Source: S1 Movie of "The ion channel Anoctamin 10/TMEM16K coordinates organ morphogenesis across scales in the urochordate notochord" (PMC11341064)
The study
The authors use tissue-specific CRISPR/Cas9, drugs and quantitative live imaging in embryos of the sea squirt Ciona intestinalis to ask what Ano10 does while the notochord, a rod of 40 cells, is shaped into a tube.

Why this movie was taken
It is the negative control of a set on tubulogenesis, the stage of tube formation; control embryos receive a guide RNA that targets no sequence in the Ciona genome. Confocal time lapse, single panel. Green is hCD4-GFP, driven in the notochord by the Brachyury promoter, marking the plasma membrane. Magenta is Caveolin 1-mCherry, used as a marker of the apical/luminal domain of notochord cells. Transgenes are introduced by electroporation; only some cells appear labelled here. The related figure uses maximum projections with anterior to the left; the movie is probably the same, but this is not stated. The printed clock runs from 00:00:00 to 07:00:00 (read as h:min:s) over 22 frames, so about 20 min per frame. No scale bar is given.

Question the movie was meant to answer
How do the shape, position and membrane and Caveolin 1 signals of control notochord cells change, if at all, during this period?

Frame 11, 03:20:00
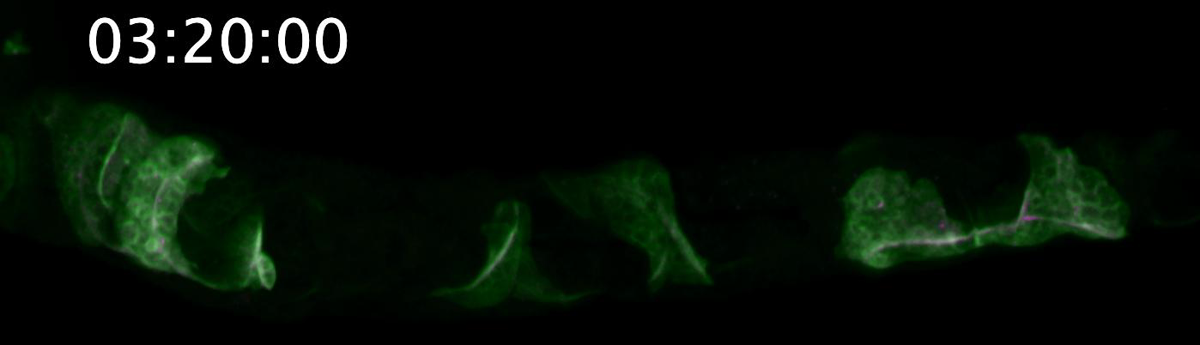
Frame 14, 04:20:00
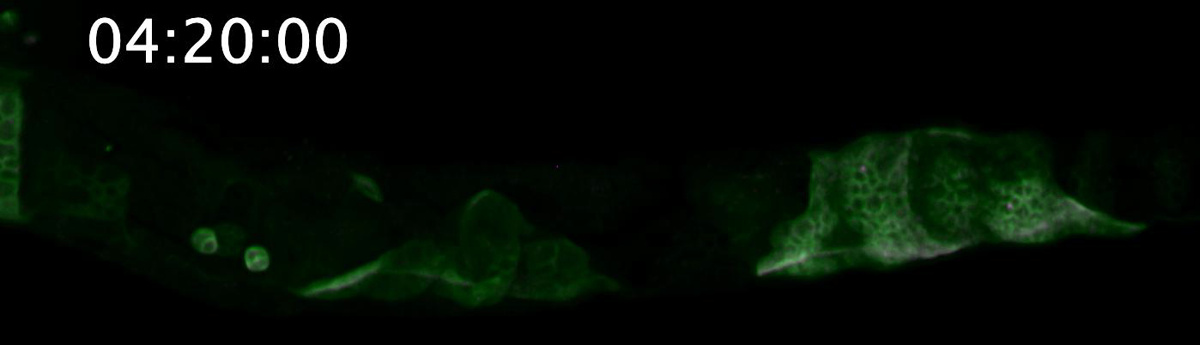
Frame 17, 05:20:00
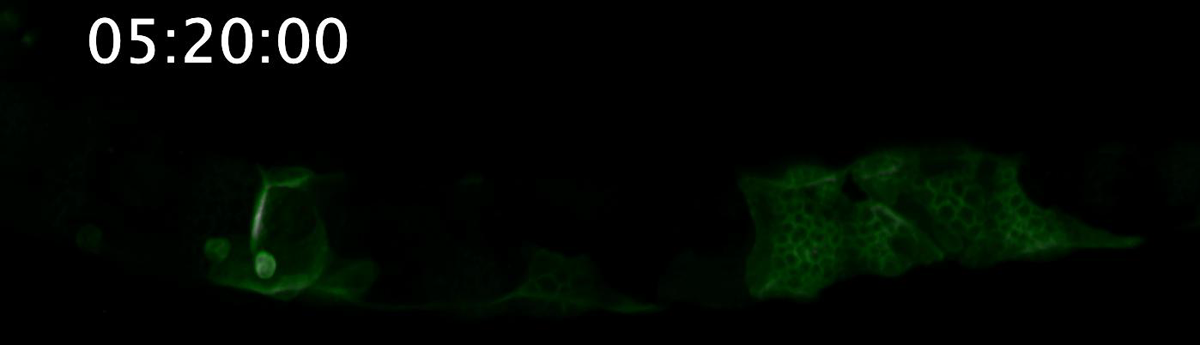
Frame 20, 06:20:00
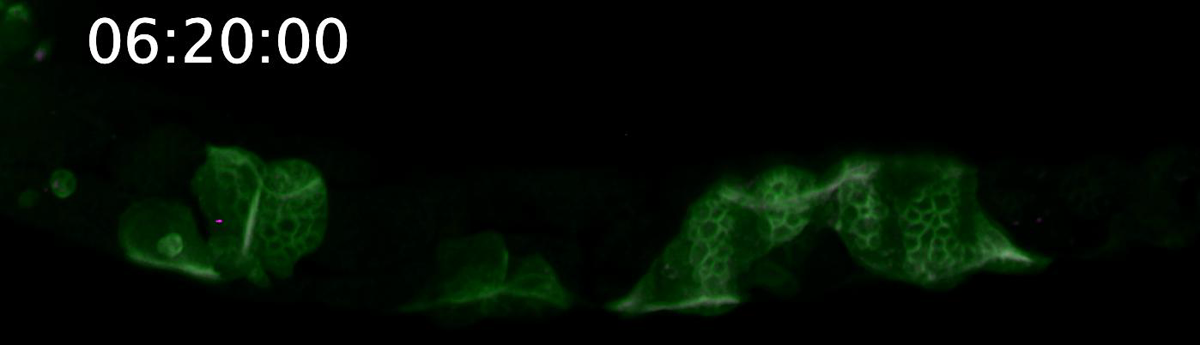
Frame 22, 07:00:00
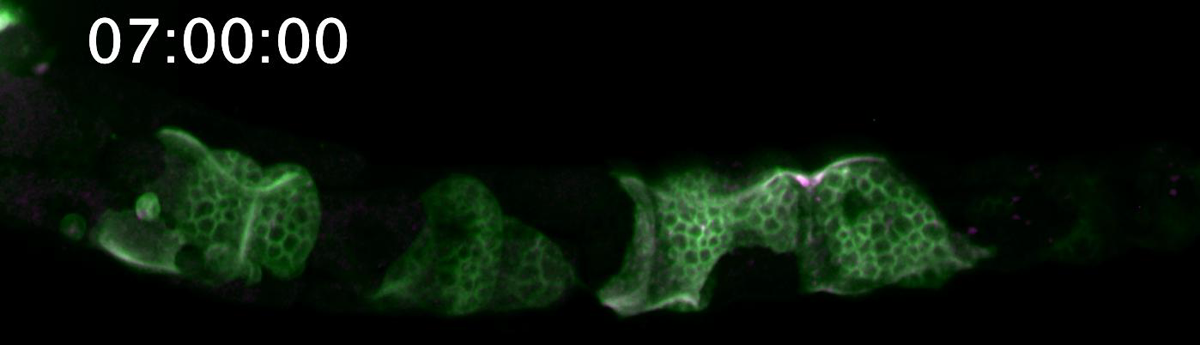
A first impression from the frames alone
A long-lived transverse bar with vesicle-filled sheets on both sides: a cell contacting itself, or a persistent septum. Seen: a straight bar rich in hCD4-GFP with some Caveolin 1 crosses much of the rod from about 05:00:00 to 07:00:00. It keeps its direction while the sheets around it change, and at 06:20:00 to 07:00:00 network-filled sheets lie on both sides. The two sheets seem to derive from one labelled cell plus a patch that joined it. Inference: two arms of one cell may meet around the tube and form a self-contact, as known in some vascular and tracheal tubes; or it is a lumen partition that has not opened; or the boundary with a second, dimly labelled cell.

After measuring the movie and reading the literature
Bar across notochord tube: probably an ordinary cell edge
In one normal sea squirt embryo a single bright line stays for over two hours between two patches of flattened, vesicle-filled cell; it most likely marks where two neighbours meet or a leftover ridge of one cell, but the movie cannot show which, or exclude one cell touching itself.

The notochord becomes a tube when lumen pockets between neighbouring cells enlarge, tilt and join while cells flatten and crawl along the wall (source text). The finding concerns one bright line in one control embryo. The decisive tests, nuclei, junction markers and the original stack, are unavailable, and the one separation test I could run went against my first reading.

Seen. The line is present in 8 of 8 frames from 15 to 22 with two detectors, and absent in frame 14: at least 140 min. It keeps its tilt (8-13 degrees) and image position, and networked sheets lie on both sides by frames 20-22. It spans only about half the rod outline, so a complete septum is unlikely. Its Caveolin signal mostly follows its GFP brightness; a clear excess appears in 3 of 8 frames, against few comparison pixels.

Untested: what makes it. I favour the contact of two labelled neighbours, perhaps left from a wall between pockets, at about 45%. Similar lines lie between labelled neighbours at two other places, the posterior pair here and the anterior cells of S7, although a blind detector did not confirm the S7 line as one consistent object. The anterior patch holds about twice its earlier share of GFP, a weak hint of a second source.

Against this, at frame 15 the dim sheet beside the line is separated from the first mid-row cell only in its upper half. Lower down the two touch, with no step down to background between them. By frame 16 line, arc and cell body form one continuous C. The two sides match in brightness and colour ratio. These fit a ridge or partition of a single crawling cell (about 30%), like the trailing edge in the paper's Fig 8, or self-contact (about 13%). A projection can also join cells that are apart in depth.

Transverse lines or stalks appear in 2 of 2 other movies that reach this stage, S7 and S3, but none lasts as long: 0 of 2. S2 and S8 do not reach it in the frames viewed. Long persistence is thus a single case.

The line is visible but unmarked in Fig 3A at 300-420 min; I found no comment in the passages read. Nearest opened paper is the source itself; only this one line's persistence is left as new. I rate it low, to be settled from the original stack.

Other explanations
1. Ridge, trailing edge or partition of one crawling cell, about 30%. For: continuous C at f16; Fig 8A-B shows a stalk and TE ridge in one example control cell; stalks or septa in S7 (oblique line about 06:30-07:30, gone by 08:00) and S3 (detected at 04:30 and 05:00, different orientation by 05:30). Against: 2 of 2 of those are much shorter-lived than 140 min.
2. Self-contact of two arms of one cell, about 13%. For: C shape, equal brightness and colour ratio, possible dorsal arm. Against: no positive evidence of a junction, two arms never seen meeting, bar fades above the ventral edge.
3. Fold or overlap of sheets at different depths in projection, about 8%; untestable without the stack.
4. Complete unopened septum, about 4%. Against: about half the outline; depth unknown.
Noise, saturation or repeated frame: excluded.

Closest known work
Nearest opened: PMC11341064 (source; passages and figures). Same movie, trailing edges, lumens merging between neighbours. What is left as new is only one line's long persistence (at least 140 min), undescribed in the passages read. PMC3913557 (opened, passages): equatorial actomyosin constriction in elongating drum-shaped cells, lumens between neighbours; transverse but basal and earlier. PMC13042197 (opened, passages): basal contractile ring and basal-to-apical membrane transport in lumen growth; no passage on self-contact returned. PMC10014252 (opened, passages): lumen formation and vesicle traffic; no bar found. Not opened, listing only: PMC8380458 (zebrafish vessel anastomosis) and PMC5931541 (C. elegans auto-fusing duct tube), analogies. Dong et al. 2011, cited in these papers, not read.

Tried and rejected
Separate sheet at f15 as proof of a second cell: withdrawn; the gap holds only in the upper half, and the sheet joins or abuts the cell lower down. Caveolin enrichment as proof of an apical surface: clear only at f16-18. Left/right brightness and red/green ratio: do not separate one cell from two. Summed GFP: weak hint only. Lifetime of comparison lines by blind detection: in S7 and S3 the boxes pick up other edges too, so lifetimes there are by eye with partial detector support; those movies have 30-min steps. Posterior-pair ridge search also picks up vesicle walls. Drift by phase correlation: inconsistent steps, up to 17 px, so fixed position is not taken as tissue attachment. Fig 3I match: not possible. First script failed, rewritten.

